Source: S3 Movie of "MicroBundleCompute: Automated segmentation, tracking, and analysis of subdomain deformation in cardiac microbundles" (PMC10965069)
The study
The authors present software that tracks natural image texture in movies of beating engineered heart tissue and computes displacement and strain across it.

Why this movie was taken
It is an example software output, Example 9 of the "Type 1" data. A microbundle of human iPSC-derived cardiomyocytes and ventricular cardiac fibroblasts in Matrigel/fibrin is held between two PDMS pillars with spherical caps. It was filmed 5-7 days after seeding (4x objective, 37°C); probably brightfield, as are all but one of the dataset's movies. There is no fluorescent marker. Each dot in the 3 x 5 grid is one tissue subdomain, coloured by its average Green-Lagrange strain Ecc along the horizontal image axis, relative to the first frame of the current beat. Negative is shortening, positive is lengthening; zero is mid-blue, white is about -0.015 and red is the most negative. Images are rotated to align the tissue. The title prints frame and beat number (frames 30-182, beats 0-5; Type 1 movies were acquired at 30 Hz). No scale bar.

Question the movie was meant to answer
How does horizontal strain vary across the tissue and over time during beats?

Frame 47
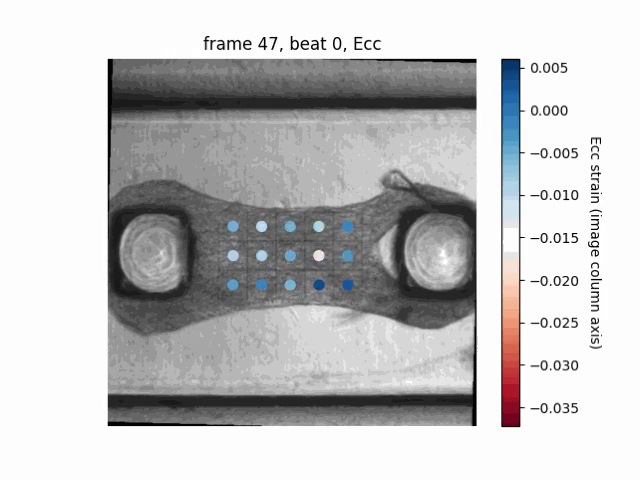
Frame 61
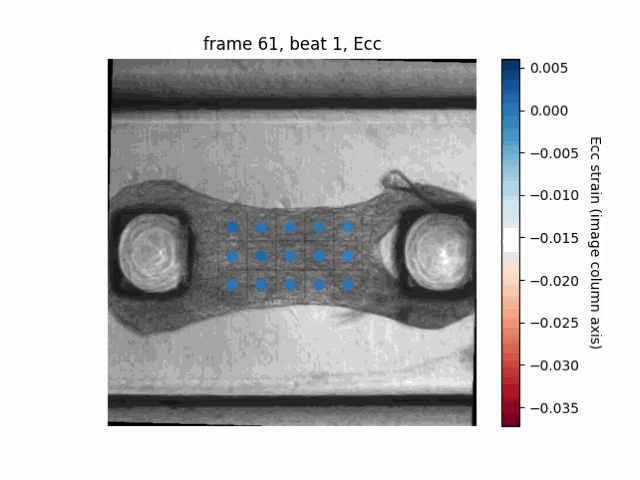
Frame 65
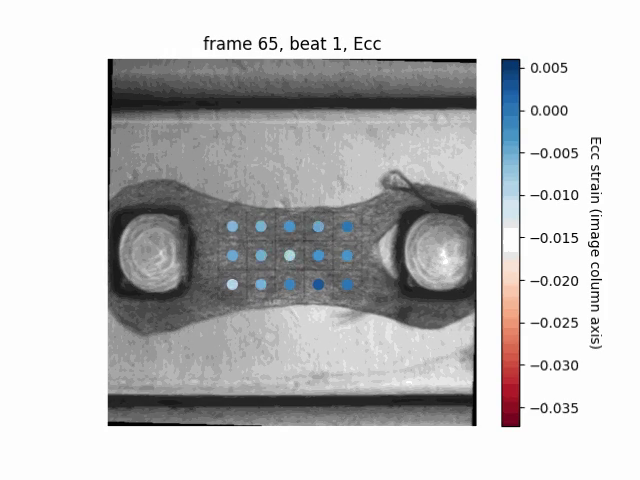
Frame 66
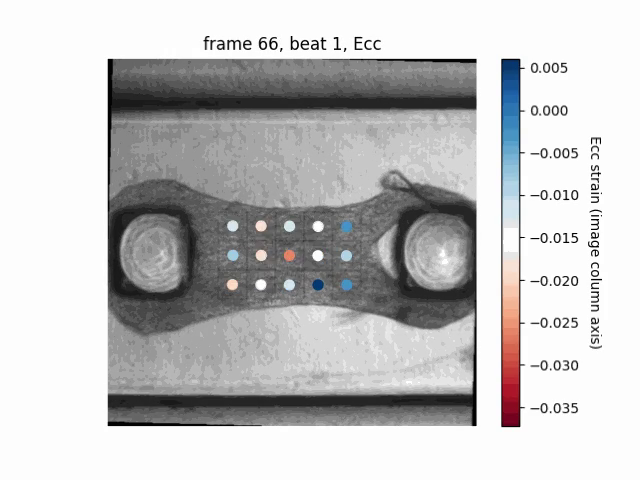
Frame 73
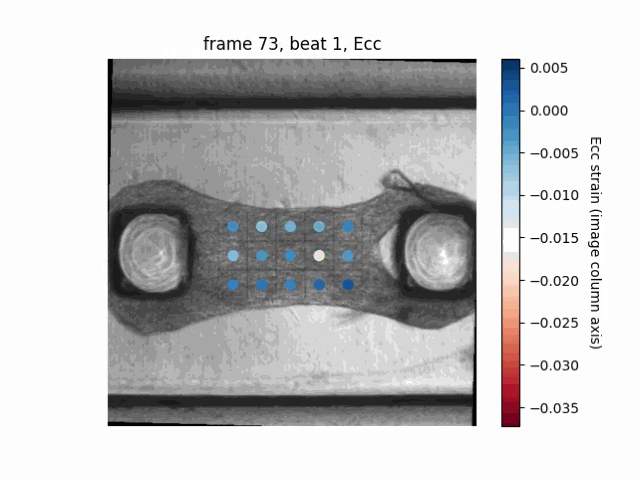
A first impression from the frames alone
A site peaks with the centre but relaxes two to three frames late in every beat. Seen: at clock frames 47, 73, 98, 125, 150 and 175 it is the most shortened subdomain, at about -0.012 to -0.020, while the centre is almost relaxed. It peaks at about the same time as the centre. Inference: relaxation alone is prolonged, perhaps through slower calcium removal or cross-bridge detachment. Known: tissue stretched during relaxation tends to release cross-bridges faster, so this site may instead be shielded from stretch. It lies directly beside the weak lower subdomain, which raises the possibility that one local defect causes both behaviours.

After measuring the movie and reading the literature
One heart-tissue patch relaxes late; cause unsettled
In one lab-grown strip of beating heart tissue, the software shows one patch staying shortened about 68 milliseconds longer than the centre in all six beats, but the compressed movie cannot tell us whether the tissue or the motion tracking causes it.

In this strip of human stem-cell-derived heart tissue, beating between two posts, the software colours fifteen patches by how much each shortens. The first reader saw that patch B4, between the centre and the right-hand gap, stays shortened after the centre has let go.

As a description of the software's output this is right. B4 starts with the centre (0.2 frame apart) but half-relaxes 1.8 to 2.3 frames later in six of six beats, about 68 ms. It is the most shortened of fifteen patches in 17 of 17 late-relaxation frames checked. The decoding matches the authors' own curve. B4 is the extreme of a spread, since other patches differ from the centre by -0.6 to 1.6 frames. Its trace is a shoulder and then a quick fall, not a drawn-out decay.

Whether the tissue is itself late remains undecided. I tracked the visible texture independently. The centre's course matched the software's (r = 0.99), but B4's mean lag was near zero at three of three window widths, and B4 was later in only three of six beats. Synthetic movies with the lag built in and mild noise showed it in six of six. That favoured a tracking effect. However, when I re-encoded the synthetic movies with H.264, single-beat timing scattered as badly as in the real movie, and the built-in lag survived in the mean at only two of three settings; mpeg4 failed outright. So my negative result is weak. Equally, I could not manufacture the full lag from an undelayed texture with a small-window tracker (0.7 to 0.8 frame), and that tracker failed on the real movie. The real B4 retains 37% of its peak at seven frames after onset, against 27% in the centre, so a smaller lag is possible.

I narrowly prefer ordinary mechanical non-uniformity (45%) to a tracking effect (40%). During relaxation the motionless line drifts from the centre towards B4, and the two pillars carry unequal peak force. Calcium removal, cross-bridge detachment and stretch shielding are untested here; published work finds sarcomeres moving out of step while calcium stays in step.

The same form was found in none of two other tissues scored; both have late patches that also begin late.

The paper plots this shoulder in Fig 5 and Fig S2_1 and remarks generally on asynchrony. What is left as new is its recurrence across six beats of one tissue. The raw Dryad film with shifted grids would decide the cause. Interest is low.

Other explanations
1. Tracking or cell-averaging effect, about 40%. For: mean re-tracking shows no lag while delayed controls with mild degradation do; strain across the cell is under 1 original pixel at peak (inference), and the paper warns of sub-pixel displacement and of sensitivity to subdomain division. A fixed texture would give the same error each beat. Against: no mechanism demonstrated; no-delay synthetic texture gave only 0.7-0.8 frame lag; heavy compression defeats my test; the two trackers agree on displacement size (r = 0.96). Untested: the original tracker on raw frames. My small-window version failed on the real movie (r = -0.52 with decoded B4).

2. Slow local calcium removal or cross-bridge detachment, about 8%. For: normal onset, late relaxation. Against: shoulder then fast fall, not a slower decay. No calcium or force data at the site; untested.

3. Shielding from stretch, or one defect shared with C4, about 5%. For: C4 lies beside B4, lengthens, and is 1.2 frames late. Against: C4's signal is about 3 colour levels; opposite errors in neighbouring cells would look alike. Untested.

4. Colour decoding or drift, about 2%: decoding matches the published curve and the reference resets every beat.

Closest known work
Nearest: PMC10965069 (source, opened in passages): plots the same B4 curve for beat 0 and states general asynchrony. Left as new: only that the lag recurs in 6 of 6 beats and affects relaxation, not onset.

PMC13492994 (opened in passages): successor paper; strain-peak asynchrony and waveform distance over 670 microbundles. Same idea; passages read do not describe a late-relaxing site; other platform.

PMC11327019 (opened in passages): neighbouring sarcomeres move asynchronously while local calcium is synchronous. Same kind of behaviour, micrometre scale.

PMC10911597 (opened in passages): faster stretch speeds cross-bridge detachment in rat trabeculae. Background to shielding; imposed whole-muscle stretch, no map.

PMC7932984 (not opened; abstract seen): single myofibrils relax slowly then fast, resembling the shoulder.

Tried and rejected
- My earlier conclusion that re-tracking favours an artefact: withdrawn as too strong after H.264 controls.
- Block-codec imitation: no-delay control gave a lag of 1.06 frames and delayed 1.91, so the method is biased late there, yet the real movie gave -0.01. This counts towards the tracking reading.
- mpeg4 and strong H.264 controls: delayed and undelayed movies could not be told apart.
- Small-window point tracker: worked on the noise-only and block-codec synthetic movies (r 0.92-0.99), failed on the real one (B3 0.63, B4 -0.52).
- Dot centroids and per-cell affine fits (r -0.54 to 0.95): too coarse or noisy. A first sliding-window run returned nothing.
- S2 Movie colours: displacement size without sign, used only for maps.
- Re-tracking was uneven across cells: C3, C4, C5, A5 agree poorly with decoded strain (r 0.58-0.84), and B1's decoded lateness (7.4 frames) was not fully recovered even in the synthetic movie (6.6).

